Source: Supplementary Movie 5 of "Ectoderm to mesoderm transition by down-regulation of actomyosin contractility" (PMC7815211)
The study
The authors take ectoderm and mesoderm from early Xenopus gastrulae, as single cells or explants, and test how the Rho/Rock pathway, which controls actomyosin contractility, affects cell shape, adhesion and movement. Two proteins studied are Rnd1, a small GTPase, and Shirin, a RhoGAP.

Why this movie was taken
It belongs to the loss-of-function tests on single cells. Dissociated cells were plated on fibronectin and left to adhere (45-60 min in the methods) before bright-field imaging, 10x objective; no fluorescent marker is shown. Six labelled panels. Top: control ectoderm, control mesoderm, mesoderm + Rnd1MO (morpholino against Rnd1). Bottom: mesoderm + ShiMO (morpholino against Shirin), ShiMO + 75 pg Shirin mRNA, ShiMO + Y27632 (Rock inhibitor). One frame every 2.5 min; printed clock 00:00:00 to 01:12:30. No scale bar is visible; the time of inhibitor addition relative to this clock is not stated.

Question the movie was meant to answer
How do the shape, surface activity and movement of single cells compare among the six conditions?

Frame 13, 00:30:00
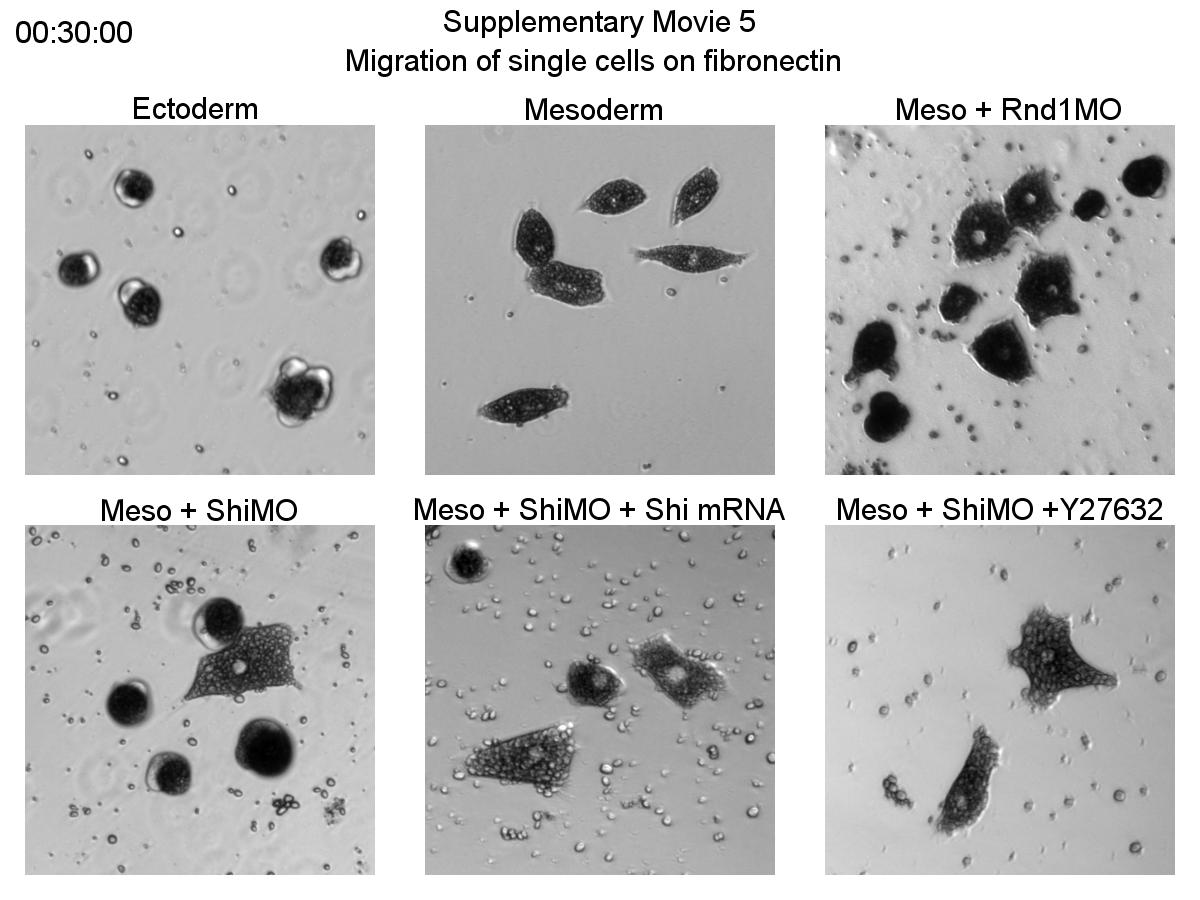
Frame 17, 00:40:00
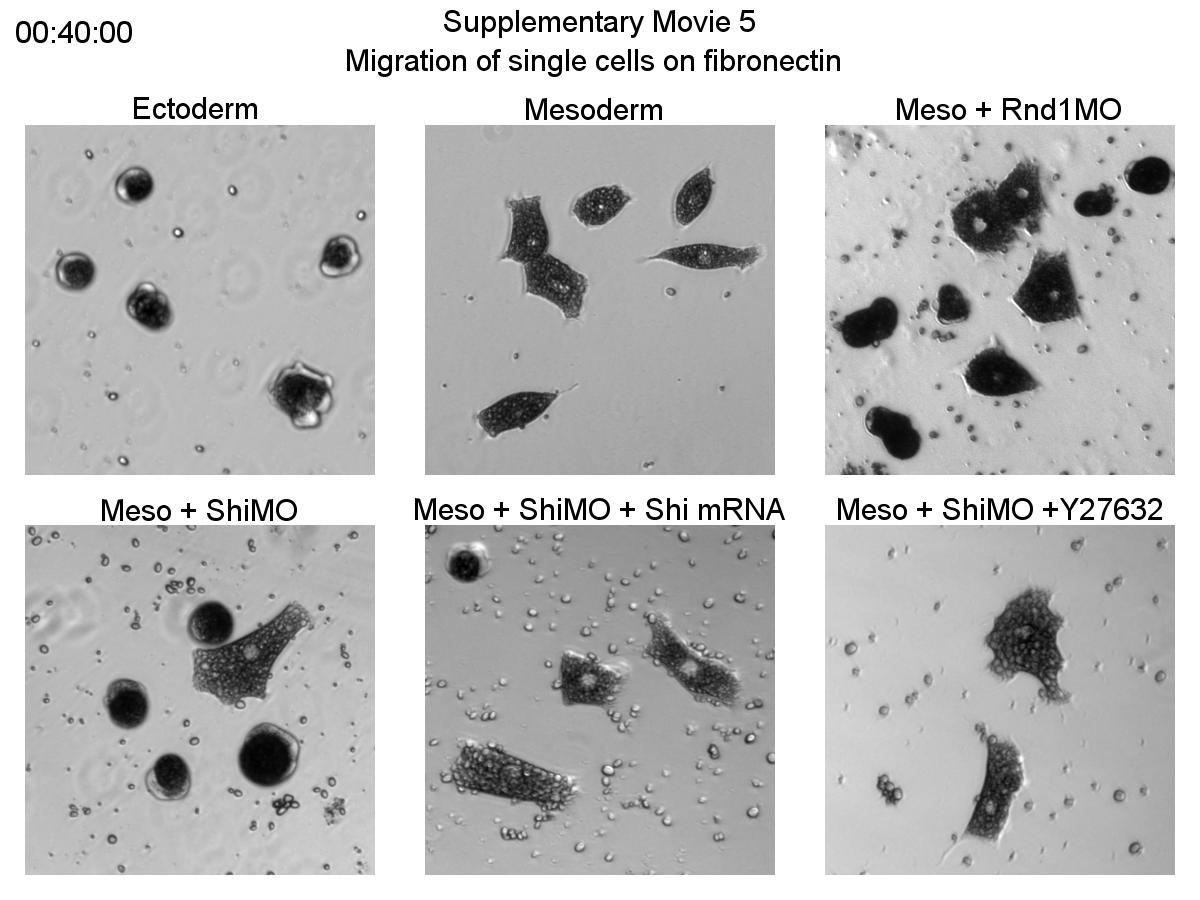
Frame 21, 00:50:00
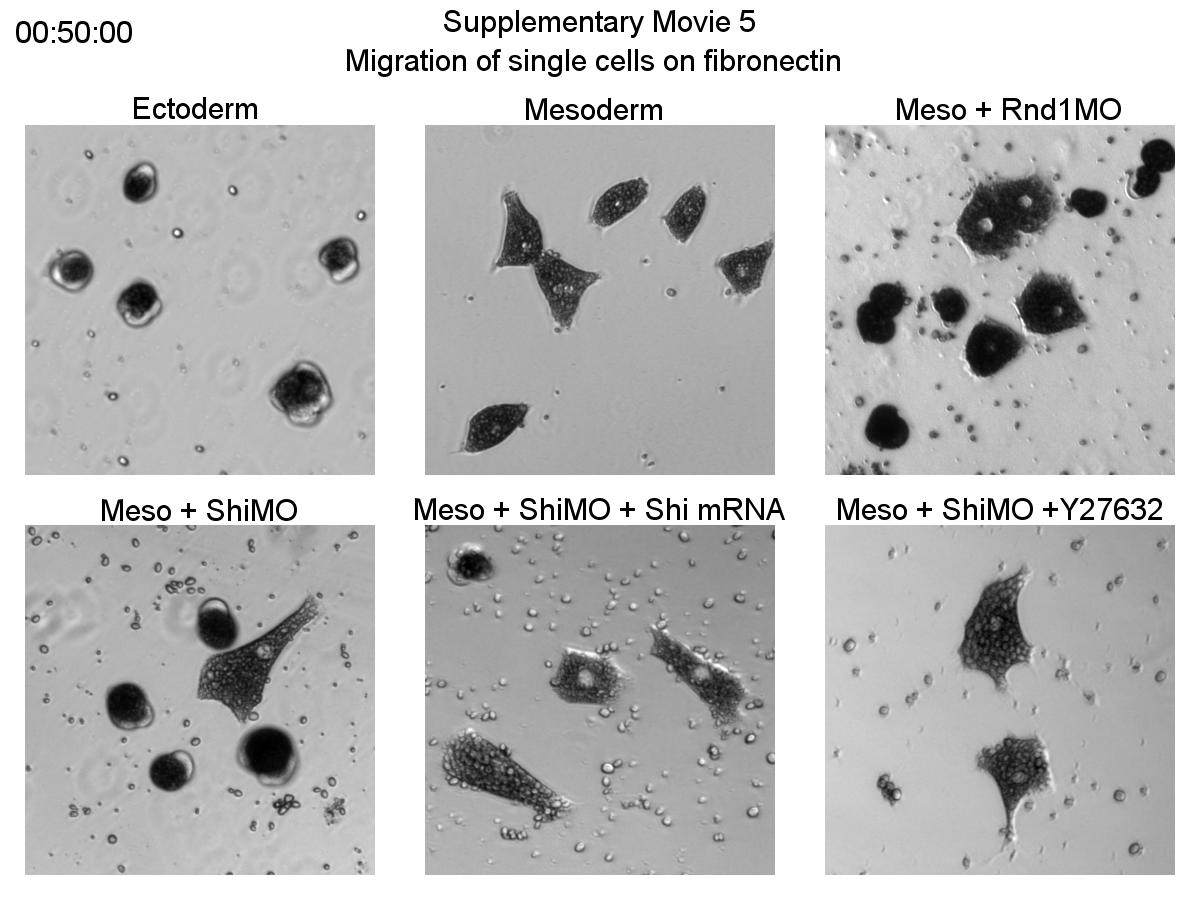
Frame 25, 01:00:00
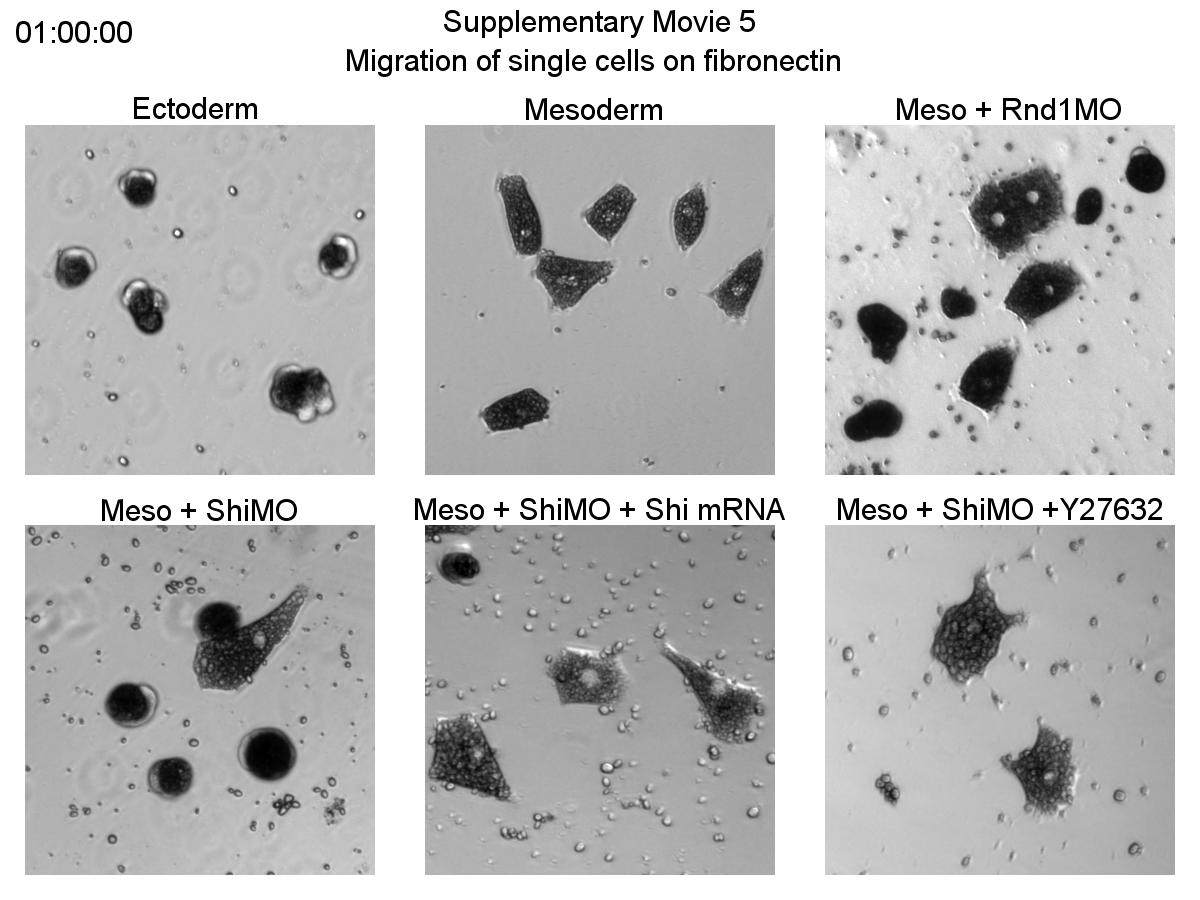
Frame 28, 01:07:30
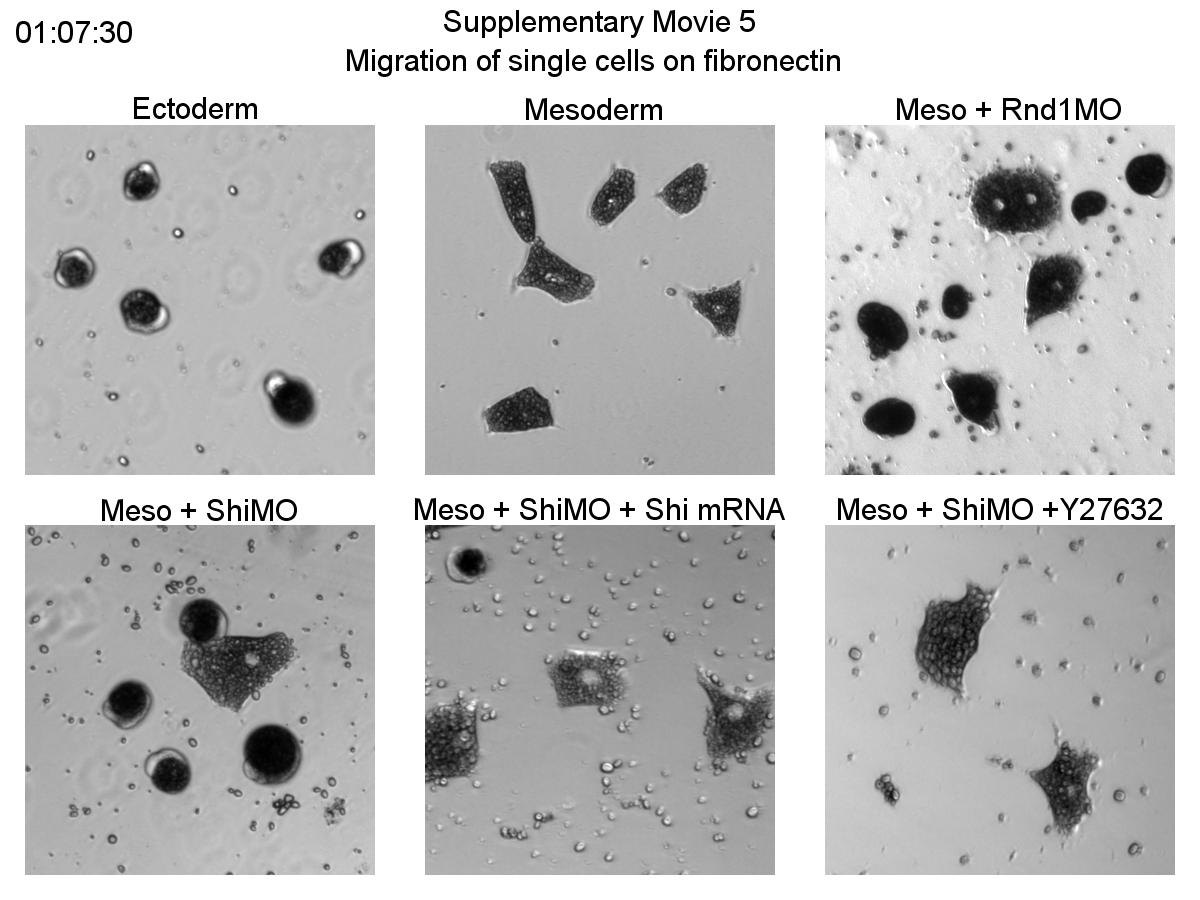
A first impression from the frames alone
Rnd1-depleted cells repeatedly form two yolk-filled lobes with a waist that changes axis, without dividing. Seen: the upper cell is two-lobed at frame 15, round at 16, and two-lobed at 17-20 with the waist lying along a different axis from frame to frame. It is lobed again along other axes at 21-24 and at 30. The lower cell takes peanut or heart shapes from frame 13 onward. Lobes can be nearly equal, contain dark yolk, and never separate. Established: a contractile cortex can drive whole-cytoplasm shape oscillations when cortical tension is uneven or poorly anchored. Inference: without Rnd1 a contractile belt may form and move around the cortex, unlike the local clear blebs of round Shirin-depleted cells. Failed cytokinesis is an alternative, but repeated reorientation fits it poorly.

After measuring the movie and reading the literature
A Rnd1-depleted frog cell keeps bulging two-lobed
In one field of frog mesoderm lacking Rnd1, one poorly attached cell kept taking two-lobed, yolk-filled shapes that pointed a new way every few minutes without dividing, and a neighbour did so weakly, most likely an extreme form of the blebbing already reported for such cells.

Mesoderm cells of the frog gastrula normally flatten and crawl on fibronectin. In the Rnd1-depleted panel, two cells at the lower left instead change shape repeatedly, and the first reader proposed a wandering contractile belt. The tests that would show a belt (myosin imaging, faster frames, nuclei, loose control mesoderm) cannot be run on this movie.

What is seen is strongest in one cell. The upper cell is two-lobed with dark yolk in both lobes in most frames from 15 to 30, and round at 16. It is elongated and notched in 16-17 of the last 18 frames, and its axis turns by more than 30 degrees in 10-12 of 13-15 consecutive pairs. Its area changes as expected for a deforming body of constant volume, not a rigid dumbbell tipped on end. Drift is at most 0.4 pixel.

Several measurements narrow the claim. The upper cell was already irregular and notched in 6-7 of 12 earlier frames, while half attached. Its axis changes match random directions and no period appears, so ordered rotation or cycling is not shown. The lower cell elongates after frame 13 (10 of 18 frames, against 0-2 of 12), but is both elongated and notched in only 2-3 of 18. One control ectoderm cell scores 2-8 of 18 depending on threshold. Sustained behaviour is therefore 1 of 5 tracked Rnd1MO cells, partial in one more, and 0 of 9 tracked cells elsewhere, including 0 of 3 round Shirin-depleted cells.

The best account (inference) is very large blebbing, in which the waist is the neck of a bulge filled with yolk-rich cytoplasm. Clear blebs switch side in the lower cell before its body deforms, and some lobes are part clear. Brief dark lobes appear in ectoderm and in a Shirin-rescue cell, and an ectoderm cell given Shirin shows a clear lobe across a shifting waist. Division is unlikely, though nuclei are hidden.

The paper reports blebbing, bulging and weak adhesion of RndMO cells. Its S4 Fig shows the round-blebbing class reduced by Rnd1 mRNA and nearly abolished by Y27632; two-lobed cells were not scored. In zebrafish progenitors, cortical contractility gives random blebbing and a belt-like constriction along one fixed axis. What is left as new is one cell's sustained, reorienting, yolk-filled lobes. I judge it a new case of a known kind, of modest interest.

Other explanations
1) Contractile belt that travels or re-forms, about 15%. For: near-equal dark lobes, waist, constant volume. Against: no ordered rotation and no period; no myosin image; 2.5 min is too slow, so it is not excluded.
2) Cell death or decline in culture, about 8%. For: debris, late change in the lower cell, late rise in one ectoderm cell. Against: no lysis, active to frame 30.
3) Failed or repeated cytokinesis, about 4%. For: near-equal lobes. Against: axis turns >30 deg in 10-12 of 13-15 pairs, round at 16, no separation. Nuclei hidden.
4) Rolling of a fixed two-lobed cell, or two stuck cells, about 3%. Against: roundest-frame area too large; upper-cell area about 2,000 px before and after.

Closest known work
Nearest opened: PMC4328143 (Ruprecht 2015; passages). Same: loose embryonic progenitors, blebbing modelled as random cortical contractility fluctuations, belt-like cortical constriction, weak adhesion to fibronectin. Differs: zebrafish, one fixed polarity axis, no Rnd1. Left as new: only the sustained, repeatedly reoriented yolk-filled two-lobed shape in one Rnd1MO Xenopus mesoderm cell (partial in a second).
PMC7815211 (source; opened): same cells, blebbing, bulging, low adhesion; two-lobed reorientation not found.
PMC3863412 (Xenopus germ cells; passages): bleb-like protrusions and body contraction and expansion in yolk-rich cells; different cell type.
PMC3989058 (bleb review; passages): cites Paluch 2005 on shape oscillations from cortical breakage, which I did not open.
PMC2683942 (Rnd1 deadhesion; abstract only).
From memory, not found or opened: Johnson 1976 and Holtfreter on circus movements of amphibian cells, Bornens 1989 on lymphoblast constriction. These could already describe the shape.

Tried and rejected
Ordered rotation: axis turns match random axes (p 0.41-0.45). Period: low autocorrelation over 17 frames, and 2.5 min sampling could alias a faster one. Regular two-lobed cycling of the lower cell: notched and elongated in only 2-3/18 frames. Onset at frame 13 for the upper cell: already 6-7/12 earlier. Distance-peak neck detector: too insensitive. Rigid rolling: rejected on area. Drift and duplicated frames: rejected. Searches did not return the old circus-movement or lymphoblast papers; this limits the search and is not evidence of absence. S11, S13 explants unsuitable.

